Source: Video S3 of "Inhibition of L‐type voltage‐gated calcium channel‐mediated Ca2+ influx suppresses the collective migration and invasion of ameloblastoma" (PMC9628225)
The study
The authors study ameloblastoma, a locally invasive tumour of the jaw, and test what L-type voltage-gated calcium channels, in particular Cav1.2 (encoded by CACNA1C), do in its cells, using a channel blocker and siRNA.

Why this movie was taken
It compares primary human ameloblastoma cells, cultured from patient tissue, transfected with scrambled control siRNA or with CACNA1C siRNA. Both were cultured with Ca2+ in the medium. Cells carry a live-cell fluorescent dye, shown in cyan; it marks the cells and does not report calcium. Two fields are shown side by side, apparently one per treatment. A faint 'Scrambled' label appears below and between the panels, nearer the right one, in the last frame; which panel is which treatment is not certain. The printed clock starts at zero and ends at 02 00 11 40, most likely 2 days 0 h 11 min 40 s, although the caption says 24 h. The methods give 10 min between images. No scale bar is visible.

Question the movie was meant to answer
Does reducing CACNA1C change how the cells move and how they are arranged relative to one another over time?

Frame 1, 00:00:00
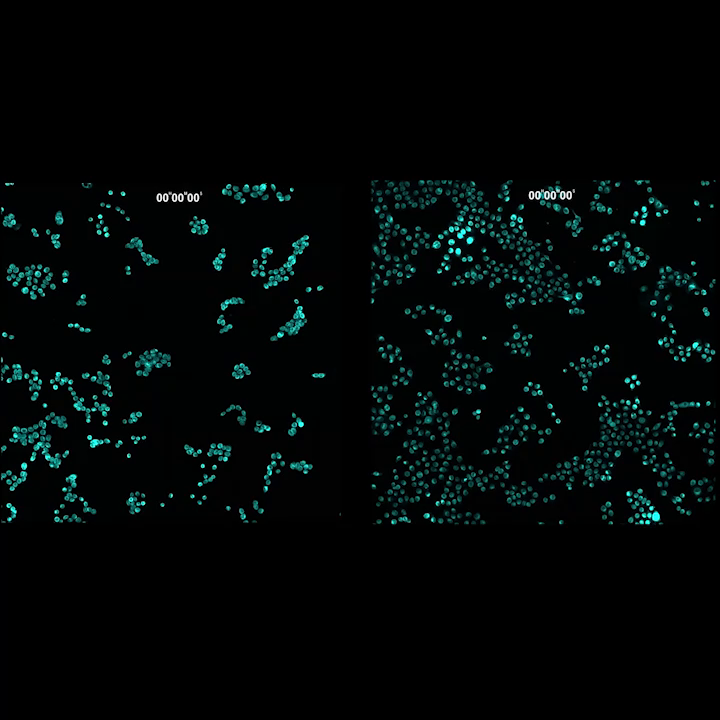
Ameloblastoma cells are tumour cells of odontogenic epithelium, and like other epithelial cells they can hold to neighbours through cadherin junctions, which need extracellular Ca2+, while crawling on actin-driven protrusions and matrix adhesions. Cav1.2, the pore-forming subunit encoded by CACNA1C, admits Ca2+ when the membrane depolarises. In other cancer cells, L-type channels help filopodia persist and mature into adhesions (PMC5146291), although that work implicated other family members. With Ca2+ in the medium in both cultures, the siRNA tests whether losing this entry route changes how cells move and keep contact. The dye marks cells but reports neither calcium nor junctions.

At the start, both populations are already patchily organised. In the sparser culture, the cells sit in small islands and short chains with few singles and wide empty ground between. The denser culture, with nearly three times as many cells, forms broad sheets plus smaller groups. Within groups, the two are alike: rounded bodies lie about one cell diameter apart centre to centre, some touching and others separated by narrow dark gaps that unlabelled thin margins could bridge. Neither population yet looks more cohesive than the other. Because cell number differs from the outset and the treatment of each field is uncertain, each culture's change from its own starting arrangement will be the fairer guide to CACNA1C.

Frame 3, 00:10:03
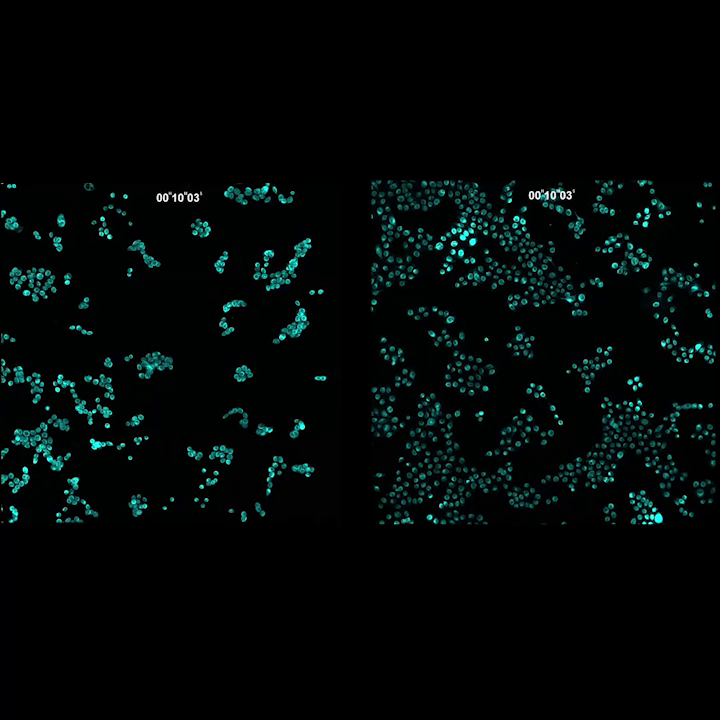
Over these ten minutes both populations largely keep their architecture: in each culture the islands, chains and loose sheets keep their outlines and nearly all their neighbours. The whole of each field shifts slightly together, which is stage drift rather than migration.

Once that drift is discounted, a few cells in the sparser culture have moved on their own. In one small group, an outlying cell has drawn in against its neighbours, and another loose cluster has become slightly more compact. Pulling by actomyosin through existing contacts, or short crawling steps by single cells, could each do this; the dye cannot tell them apart. Larger islands and the curved chains hold together without obvious loss or gain of cells, so their contacts are at least stable on this timescale.

The denser culture shows no clear rearrangement. Ten minutes is short for epithelial crawling, so a difference due to CACNA1C cannot be judged yet.

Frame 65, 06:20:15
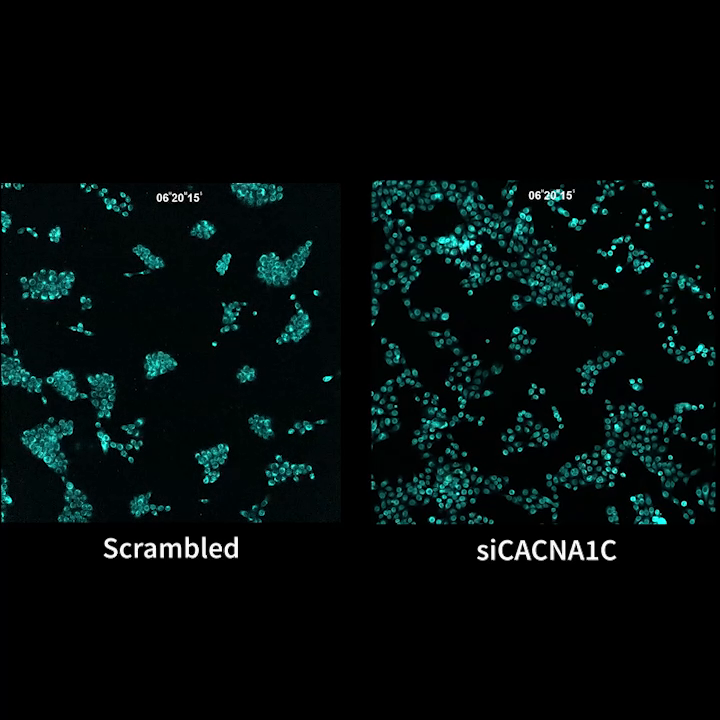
The labels now identify the sparser culture as scrambled control and the denser one as CACNA1C knockdown, settling the earlier uncertainty. Control cells consolidate into cohesive islands. Within the first hour, loosely spaced neighbours close their gaps and pack together; over the next five hours, whole clusters remodel more slowly. A ragged, branched colony fills in to a compact wedge, and a chain bridging two groups draws into each of them and breaks, leaving two separate islands. Cadherin adhesion with actomyosin tension, helped by crawling, would probably do this. It is not universal: one small row of cells loosens into a string.

The knockdown cells also close gaps: over the first two to three hours their bodies look larger and many neighbours come to touch, probably as freshly settled cells flatten, though brighter labelling could exaggerate this. They then crowd locally, while the sheets' broad outlines persist. Early compaction is therefore not lost after CACNA1C knockdown. Movement is equally slight in both cultures at about two hours, but by about 4:30 control cells shift nearly twice as far as knockdown cells in the same time. What separates the cultures so far is the later remodelling of whole clusters, which could reflect weaker Ca2+-dependent contractility or crawling, though denser sheets could also restrain it.

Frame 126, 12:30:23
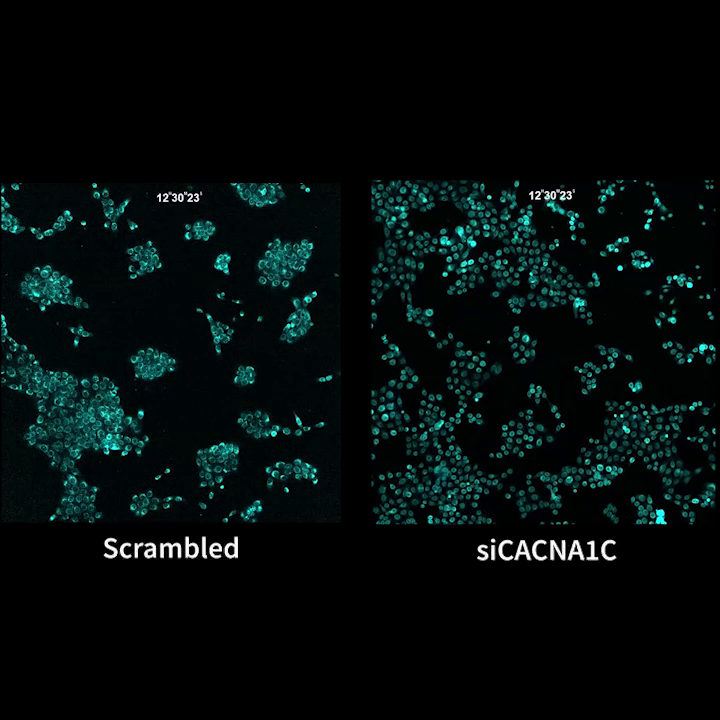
Control ameloblastoma cells now move as groups that fuse. Within the first hour, the island at the field's edge joins its neighbour into a band. The band advances on the wedge-shaped colony and a nearby island, all three are connected by about three hours, and the gaps between them then fill. The loose chain beside them is absorbed last, leaving one broad, continuous mass. Collective crawling probably brings the edges together, and new junctions with cortical tension then keep them joined and round them up. A large colony also folds its protruding arm into its body. Isolated islands mostly stay apart, so fusion seems to need close neighbours, and one small group instead sends out elongated cells.

Knockdown cells remain motile, but their neighbourhoods shift only about a third as far as the control's in the same time. A crowded patch in the upper sheet spreads into more even spacing, and a sparse arc breaks into small clumps. From about 9:20, spindle-shaped cells in single file link the upper sheet to a patch below it, so knockdown cells can elongate and bridge. No fusion on the control's scale follows. Cav1.2 may therefore support how fast groups advance and join rather than the ability to make contact, although sheets that were already broad leave fewer separate islands to merge.

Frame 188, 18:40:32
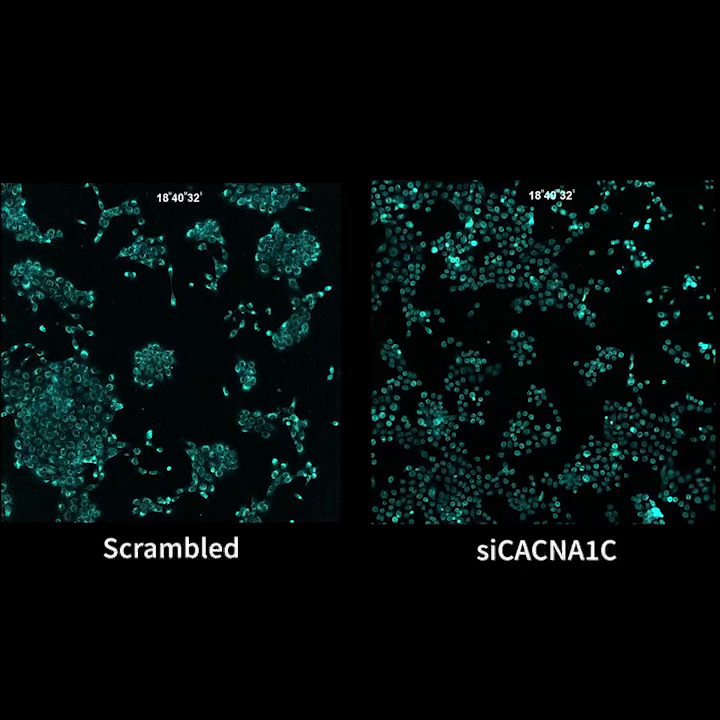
Control ameloblastoma cells now do two opposite things: large colonies hold together and round up while their edges and small groups shed cells. The fused mass loses its arm toward the field's edge from about 15:30, leaves scattered single cells there, and is nearly round by 18:40. Its crowded, bright interior also relaxes into more even spacing, probably as piled-up cells spread on the substrate while tension at the rim smooths the outline. Meanwhile, its trailing tip breaks into singles, and the small group with elongated cells stretches into a string by about 15:30, then disperses. The isolated round island stays compact. This qualifies my earlier picture: cohesion here is strong in large groups but not permanent, and weak contacts can probably be outpulled by crawling.

Knockdown contacts are reversible too: the single-file link below the upper sheet parts by about 15:40, while a curved chain and its neighbouring patch merge into a loose group, and a few stretched cells reach from there toward the lower sheet by 18:40. The sheets largely persist, and cells still shift less than half as far as control cells in the same time. Cav1.2 may therefore set the pace of joining and parting more than whether either happens; the denser culture remains a confounder.

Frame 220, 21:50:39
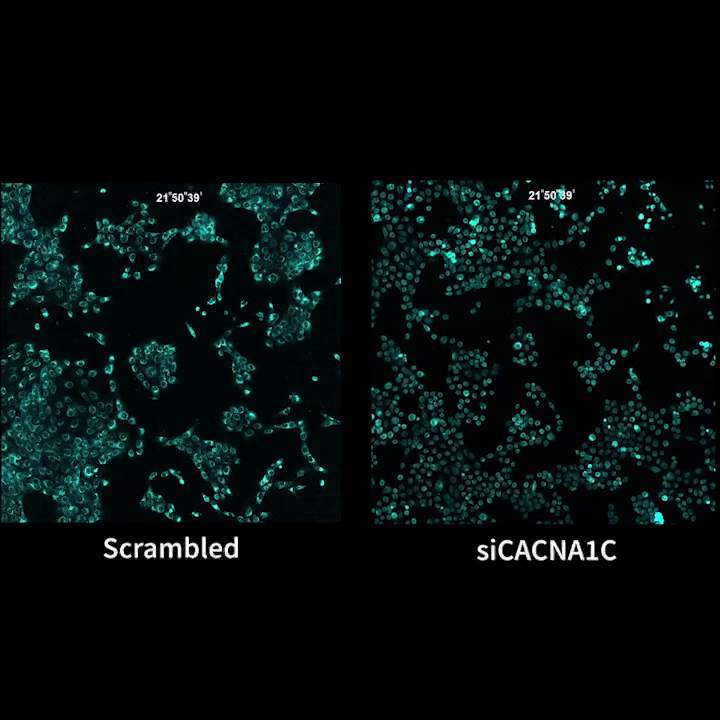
Control ameloblastoma cells switch from rounding up to spreading, while still joining nearby groups. The large colony loses its round outline within the first hour: it broadens toward the field's edge and merges more widely with the cluster below. Its interior cells then space out, and from about 19:40 cells along its free margin peel away in single file, still linked end to end. Protrusive traction at the rim probably now exceeds the inward tension that rounded the colony. Two pairs of upper islands also fuse by about 20:10, so contacts form and loosen at the same time. The isolated island widens without dispersing, its centre becoming sparser with no obvious gain in cells, so spreading explains its growth.

Knockdown groups move less, but they do join. Cells fill the space between the two lower sheets and the small group lying between them, linking all three by about 21:50, and the central group trails a short file of cells toward the left sheet. The crowded patch in the lower sheet loosens. This fusion is slow and keeps the outlines of each group, with bodies mostly small and rounded. Net movement is reduced rather than absent, perhaps through weaker Ca2+-dependent contractility or adhesion turnover, although crowding could contribute.

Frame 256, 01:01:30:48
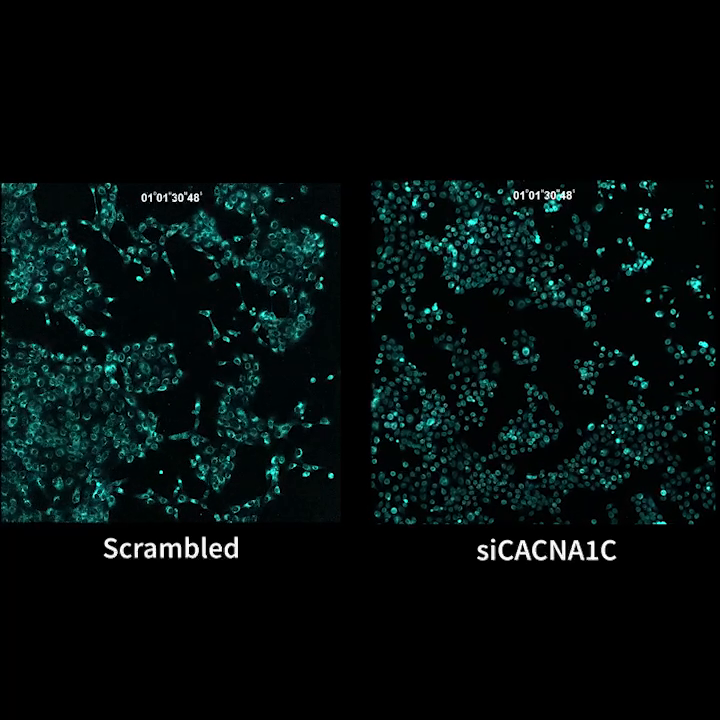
Control ameloblastoma cells now use strands of single cells to join colonies. The chain that peeled from the large colony stretches along its free margin and sends a side process to the round island, which had stayed separate throughout; they touch by about 23:30. By about 24:30 the chain's far end also reaches the colony above, so one strand briefly joins three colonies. The contact with the island broadens while the large colony's edge advances, and by 25:30 that gap is largely filled, whereas the link to the upper colony has thinned to a fine process. Crawling cells probably make the first contacts, and only those reinforced by followers last. This corrects my suggestion that fusion needs close neighbours: a chain can span the gap.

Contacts remain reversible. Two small groups beside the island merge by about 23:00 and join the cluster below by 23:40, but by 25:30 that cluster has largely parted from them again, with elongated cells nearby.

Knockdown cells thicken the link between the lower sheets, and the central group keeps its tail toward the left sheet, but the upper groups hardly change and shifts per unit time are only about a third of the control's. This fits slower net movement and remodelling after CACNA1C loss, although different starting density remains a confounder.

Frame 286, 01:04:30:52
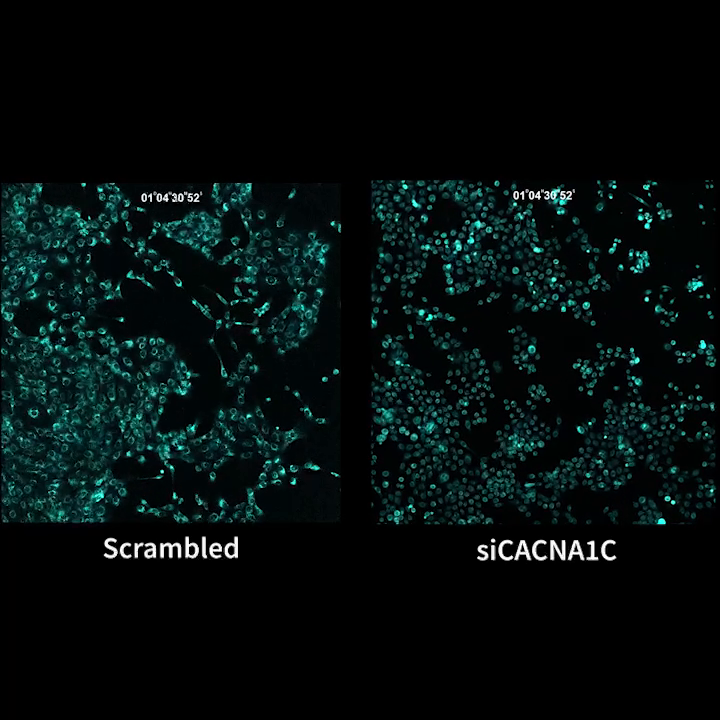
Control ameloblastoma cells are turning separate colonies into one connected network, repeating the sequence of strand contact followed by broadening. Elongated cells ahead of the large colony link it to the cluster beside it by about 26:00. The bridge is several cells wide by 27:00, and the cluster's groups draw into a continuous band. The thinned link to the colony above is rebuilt by about 26:30 and then widens, enclosing gaps that begin to close. Local movement is at its fastest here, and the rear of the large colony moves with its front: cells stream in across the field's edge at roughly half a cell length per hour. Incoming cells therefore help to fill the field, and the colony advances as a body rather than only by its leaders.

Other control cells elongate and line up across the open centre, reaching toward groups on the far side by 28:30, while the upper part of the central cluster thins, probably because its cells leave.

Knockdown groups show no such inflow. The tip of the central group separates into a small clump, but its base broadens from a thin tail into a contact several cells wide with the left lower sheet. Cav1.2 loss may thus slow traction and collective advance without preventing fusion; density could also contribute.

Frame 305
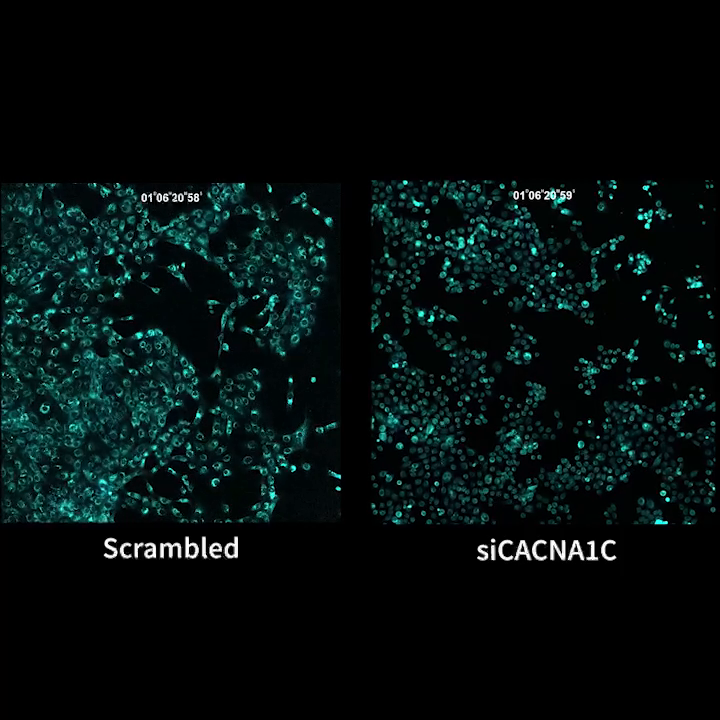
Control ameloblastoma cells keep fusing along broad fronts, but a strand on its own can fail. The line that reached across the open centre breaks by about 29:00. Cells on one side gather toward the upper colony, a few elongated, branched cells are stranded between, and those on the far side form a thin link down toward the central cluster. Strands probably last only if followers reinforce their junctions before crawling cells pull apart.

Where colony margins are already close, the gaps close from several sides. The pocket between the upper and large colonies is mostly filled by about 29:40, and the upper island joins its neighbour through a widening bridge. The large colony's free edge becomes a smoother, bulging arc with a brightly labelled, crowded rim by 30:00, consistent with renewed edge tension, though brightness may only reflect thicker cells. The concave gap beside its bridge narrows as cells move in, while the joined lower band loosens.

Knockdown cells also fuse, more gradually: the central group merges further with the left lower sheet, so the space between them shrinks toward a rounded gap. The upper sheet and the wide spaces change little, so remodelling is slower and more local than in the control; density remains a confounder.

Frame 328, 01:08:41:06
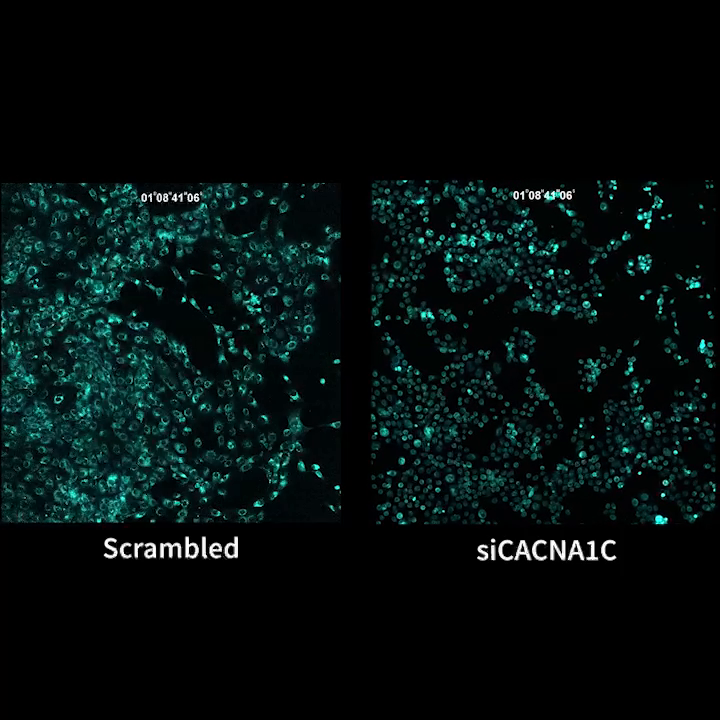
Control ameloblastoma cells erase the boundary between the large colony and the central cluster. The colony's front advances into the remaining concave gap, which is nearly closed by about 31:10, and by 31:30 cells from both sides intermix with no visible seam. Below, the neighbouring hole shrinks more slowly. Crawling probably closes these gaps, with tension around the hole helping. The colony's free rim loses its crowded, bulging form: cells behind it lie elongated along the edge around 31:30, then space out as the arc flattens, so edge tension probably relaxes once the colony is joined at its flank.

The thin link across the open centre snaps by about 30:40, leaving cells tethered by fine processes, probably stretched protrusions or retraction fibres. By 32:10 the stranded cells realign into a new chain toward the far group. I earlier treated strand failure as an end point; released cells can evidently try again.

Knockdown cells complete one slow fusion: by about 31:30 the central group and the left lower sheet meet on both sides of the space between them, enclosing it as a rounded gap. The wider spaces stay open, and neighbourhoods still move only about a third as far as the control's in the same time.

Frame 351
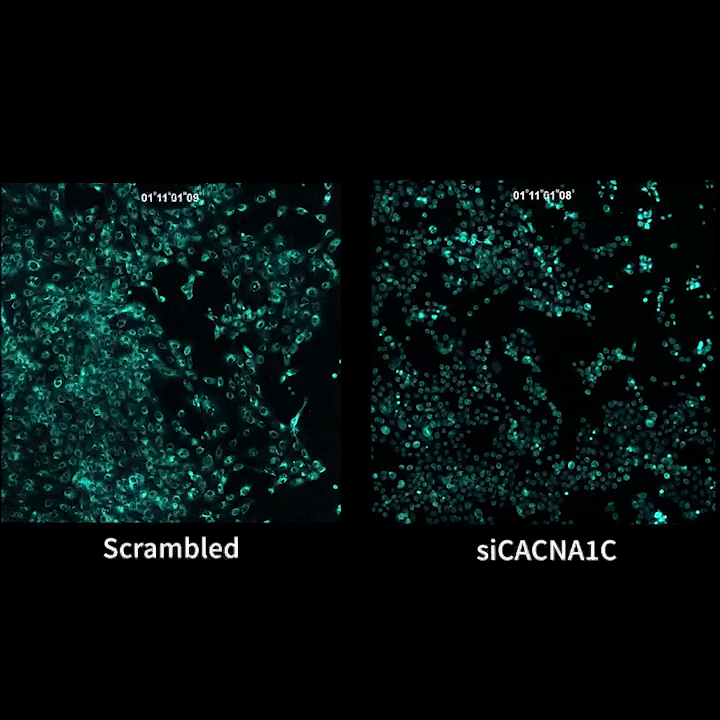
Control ameloblastoma cells partly undo the recent fusion. From about 33:30 the cells on the joined flank space out, and by 34:10 a gap opens between them and the crowded mass. It widens by 35:00, leaving loose single cells and a small compact clump. The crowded mass keeps its core, so its cells probably pull inward through strong junctions while weaker contacts at the flank give way to outward crawling. This corrects my view of that boundary as erased: intermixing did not make the join permanent.

Fusion continues elsewhere. Cells fill the narrow corner of the open centre between the upper and large colonies, and most of the stranded cells gather into the far group. At the outer edge, a branched cell stretches into a long spindle, suggesting strong polarised traction.

Knockdown cells rearrange modestly: one central clump draws out into an arc and the lower sheet loosens in places, while the main groups persist. They remain motile, but without comparable elongation; density still confounds the comparison.

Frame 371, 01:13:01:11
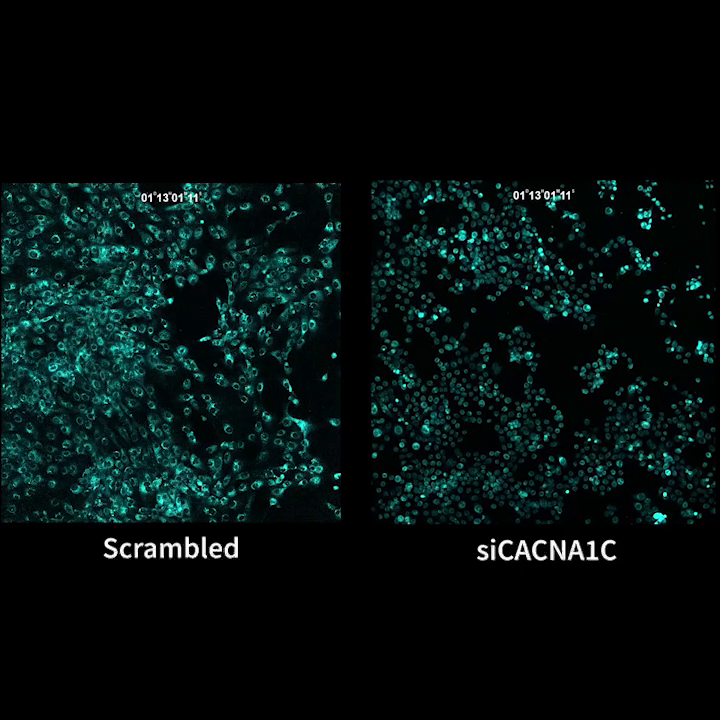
Control ameloblastoma cells turn the single crowded mass into two dense centres joined by stretched cells. From about 36:00 the middle of the mass thins, and by 37:00 long cells lie parallel across it, running between the upper and lower centres. Each centre probably pulls on the other through cells that stay attached. The alignment argues for sustained tension here, not the clean parting seen at the flank.

Next to it, a line of cells spans from the mass to the far group by about 35:40, dividing the open centre from the flank gap, but it looks thin or interrupted by 37:00. The last stranded cells crawl into the far group by about 36:40, leaving the open centre empty. The long spindle at the outer edge shortens into a broad, branched cell, so its polarised stretch was temporary.

Knockdown cells keep the rounded gap enclosed between the joined central group and left sheet; it widens slightly and its rim becomes cleaner, while a small clump tightens and cells line the central group's free margin in a single-file arc. That arc follows a margin with mostly rounded bodies, unlike the long parallel cells in the control. Lower traction or weaker force transmission could explain this; so could the different density.

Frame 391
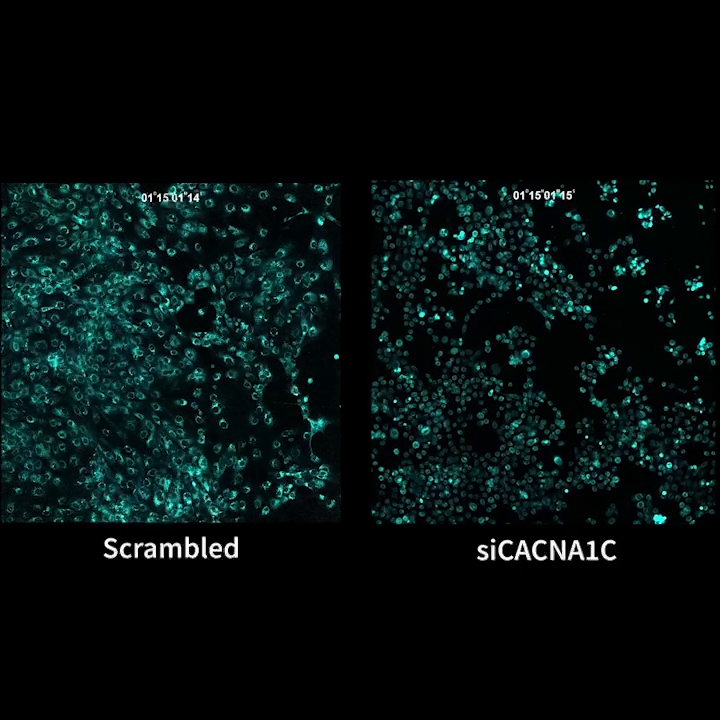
Control ameloblastoma cells close most of the open centre and relax the tension between the two dense centres. The opening narrows slowly until about 38:10, then shrinks quickly to a small rounded hole holding one labelled cell by 39:00. Cells advance from several sides, including a group from the upper margin, so crawling probably does most of the work, perhaps helped by tension around the rim. Cells also spread out of the upper centre, leaving it more evenly spaced, and the stretched zone below it partly refills while some elongated cells remain. The link therefore loosens without breaking. The flank gap is only partly repopulated, and the branched edge cell again extends long, thin processes.

Knockdown cells form a single-file arc below the upper sheet, distinct by about 38:40, and a central clump trails toward the lower sheet. As in their earlier strand, they can line up and bridge, but the labelled bodies in this one stay mostly rounded, suggesting weaker stretching rather than an inability to link. Density still confounds this.

